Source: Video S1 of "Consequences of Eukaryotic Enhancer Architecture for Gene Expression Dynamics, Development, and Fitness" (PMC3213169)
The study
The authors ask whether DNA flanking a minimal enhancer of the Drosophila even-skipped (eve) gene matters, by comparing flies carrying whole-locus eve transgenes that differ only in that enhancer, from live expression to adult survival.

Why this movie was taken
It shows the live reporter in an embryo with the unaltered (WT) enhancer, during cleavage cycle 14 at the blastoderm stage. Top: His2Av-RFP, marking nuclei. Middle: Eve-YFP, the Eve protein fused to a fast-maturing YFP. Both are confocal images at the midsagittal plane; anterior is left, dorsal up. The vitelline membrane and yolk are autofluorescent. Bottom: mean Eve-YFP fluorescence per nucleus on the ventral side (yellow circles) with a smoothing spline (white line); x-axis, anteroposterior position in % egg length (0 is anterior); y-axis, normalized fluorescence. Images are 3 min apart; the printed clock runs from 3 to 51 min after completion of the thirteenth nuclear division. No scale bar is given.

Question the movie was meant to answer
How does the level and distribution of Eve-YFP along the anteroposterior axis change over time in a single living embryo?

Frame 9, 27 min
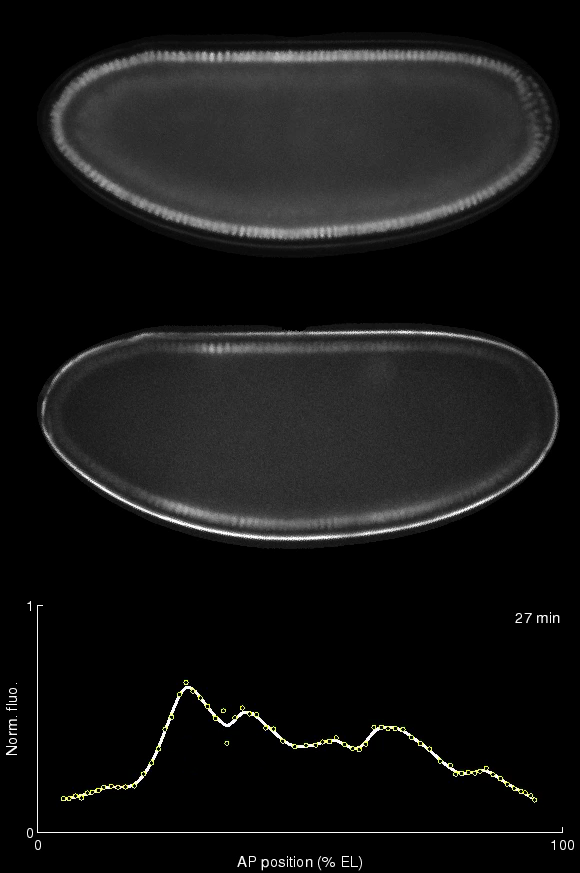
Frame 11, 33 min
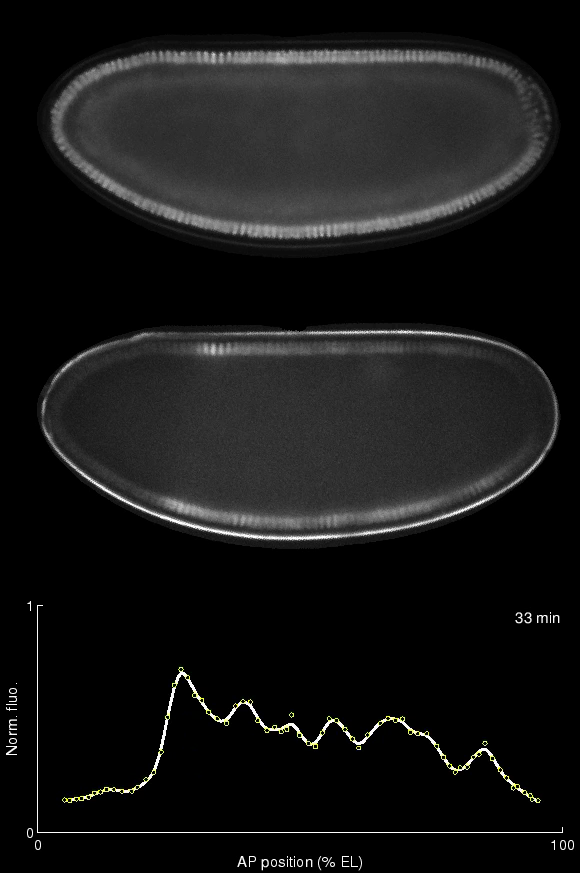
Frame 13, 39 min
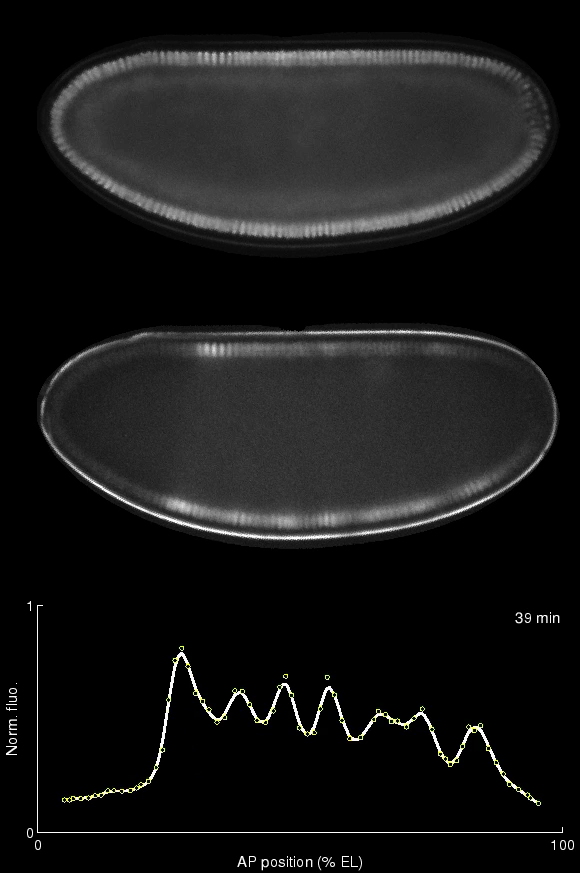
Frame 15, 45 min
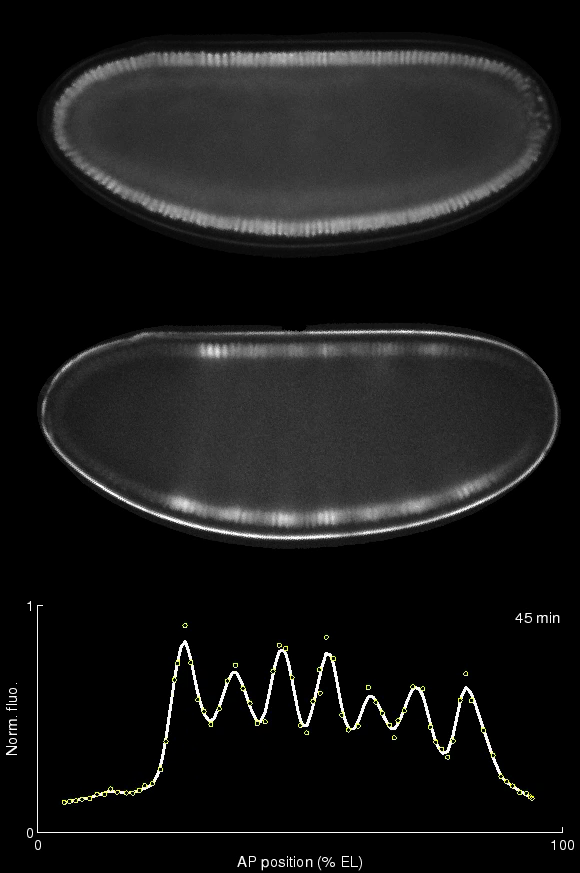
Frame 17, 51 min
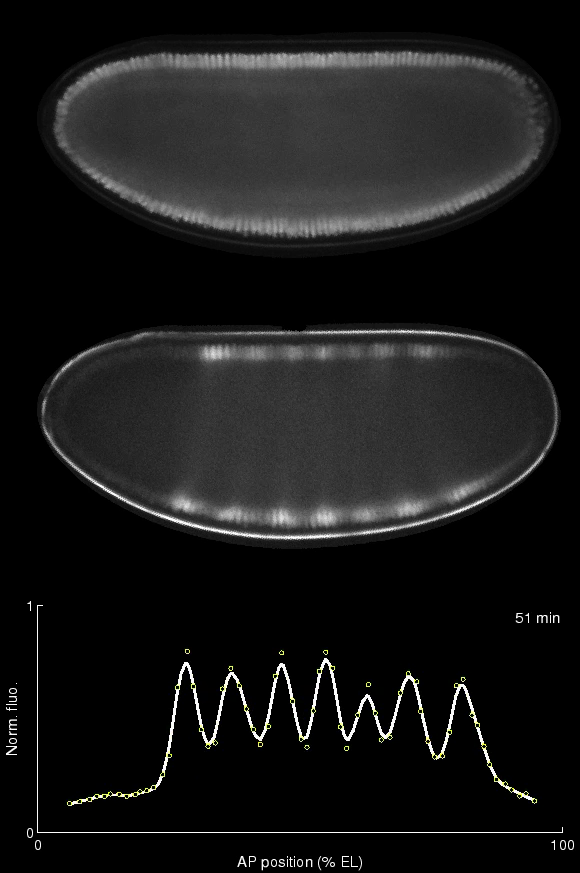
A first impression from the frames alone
Early stripes stall together at about 30-36 min, then rise again as stripes 3 and 4 surge. Seen in the plots: stripe 1 is about 0.67, 0.70, 0.70 at 30, 33, 36 min, stripe 2 stays near 0.58 and stripe 5 near 0.51. They then resume: stripe 1 to about 0.78 (39 min) and 0.84 (45 min), stripe 2 to about 0.67 (42 min) and 0.71, stripe 5 to about 0.57 and 0.60. Stripes 3 and 4 jump most over 36-42 min. This looks like two phases, a first rise to local synthesis-decay balance and then a nearly synchronous second wave across stripes built by different enhancers. The notes mention a late general boost but not the preceding pause. Established knowledge: late eve expression adds an autoregulatory element. Inference: the pause may be the hand-over from stripe enhancers to that element, or a delayed change in Eve decay.

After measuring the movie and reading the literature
Much of Eve's pause is shared nuclear dimming
In this one embryo the early stripes of Eve protein do slow at about 30–36 minutes and then rise again, but an unrelated histone marker dims and recovers in the same nuclei at the same time, which accounts for roughly half or more of the pause, leaving a smaller slowing that this movie cannot explain.

Not tested, because the material is absent: replicate embryos, a late-element deletion, Eve decay. One test went partly against me: correcting for the histone channel shrinks the pause but does not abolish it.

The first reader saw early Eve stripes (1, 2, 5) stall at about 30–36 min and rise together as stripes 3 and 4 surged, and suggested a hand-over between enhancers. The plotted numbers are right: stripe 2 holds at 0.58, 0.58, 0.57 and stripe 5 at 0.52, 0.50, 0.51; stripe 1 is flat only from 33 to 36 min. I re-measured nuclei on both sides; the profiles reproduce the plot (r = 0.98–0.99). By a fixed rule, 9 of 14 stripe traces gain less at 30–36 min than in the 6 min before and after, including stripes the reader did not name.

The reader's own refuting test was a matching change in histone. There is one. His2Av-RFP, mostly maternal, falls to a minimum at 36 min and recovers: ventral 131.0, 128.5, 125.8, 129.4, 130.7; dorsal 125.3, 121.9, 115.8, 118.0, 124.5 (30–42 min). Frame-to-frame departures of YFP correlate positively with RFP in 14 of 14 stripes, above 0.5 in 11. Scaling by RFP cuts the mean pause depth from 9.5 to 3.9 grey levels and straightens dorsal stripe 1, from 19/13/30 to 23/24/20.

Against this reading, 8 of 14 stripes still pause after scaling, and the count runs from 1 to 9 with the background chosen. Depth-integrated YFP still pauses in rate in 7 of 14. Stripe-free head nuclei dim over 30–36 min but do not rebound. So a shared change explains about half or more, with a residual that is not excluded.

The cause of the dimming is inferred. Vitelline brightness and histone contrast show no defocus. Nuclei lengthen until 36 min and then level off, near when membranes reach their bases (38.2±2.2 min, Fig S12); dilution, mask change or imaging depth would fit. Stripe 5 is also separating from 6 at that time.

The source paper plots stripe ratios, in which a shared change cancels, and calls stripes 2–7 steadily increasing. Live eve transcription is reported to rise gradually to about 35 min (PMC7864633); an enhancer hand-over is described for ftz (PMC10373528). The surges of stripes 3 and 4 are real but ordinary. A synchronous two-phase programme is not supported.

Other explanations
1) Hand-over from stripe enhancers to the late autoregulatory element: about 10%, for the residual only. For: whole-locus transgene with the late element (Fig 1 legend); a residual pause in 8 of 14 stripes after scaling. Against: RFP, mainly maternal and not under eve control, has the same time course; the live eve-BAC passages read describe a gradual increase to a peak near 35 min (PMC7864633), though transcription is not protein. Needs late-element deletion: cannot be run here.
2) Delayed change in Eve decay: about 5%. No decay measurement exists here.
3) Ordinary stripe-specific maturation as an additional factor: about 40%. Stripes 5 and 6 are one broad domain at 27–33 min and separate at 36–39, which fits the pause left in ventral 5 and 6. Does not explain ventral 1 or RFP.
4) Spline and sampling noise: contributes to the size and exact frame. The paper gives about 10% mean spline error at extrema; stripe curvature rms is 2–5%. Not the sole cause: 9 of 14 pixel traces pause together.
5) Saturation or per-frame normalisation: unlikely; vitelline brightness drifts smoothly and saturated pixels are few; pixel-to-plot slope 0.0049–0.0050 in the frames tested up to 45 min.

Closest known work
Nearest: PMC7864633 (opened at selected passages). Same gene and stage, live; all stripes gradually increase in transcription to a peak around 35 min. It measures transcription rather than protein, and no pause appears in the passages read. What is left as new: only an unexplained residual slowing of Eve-YFP in one embryo.
PMC10373528 (opened at selected passages): ftz passes from an early to an autoregulatory enhancer through a roughly 10-min intermediate phase; different gene, transcriptional bursts, towards longer and brighter bursts.
PMC10948998 (opened by keyword): only reference-list matches; nothing on a pause found.
PMC3213169 (source, opened): steady stripe maturation.
PMC12752513 (not opened; listing only): stripe-specific versus 7-stripe elements in ftz.

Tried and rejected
My earlier stronger claim, that RFP scaling removes the pause, failed when counted: it shrinks it but leaves 8 of 14. Local RFP scaling per stripe was noisy (stripe 2 jumped by 16 at 42 min), so a trunk-wide median was used. Defocus blur and saturation: not supported. Positive checks: image profiles reproduce the authors' plot at r = 0.98–0.99, and the surges of ventral stripes 3 and 4 survive scaling (27.1 and 37.3 at 36–42 min). Tests that could not be run: replicate embryos, faster sampling, late-element deletion, Eve-YFP decay, an independent focus reference.

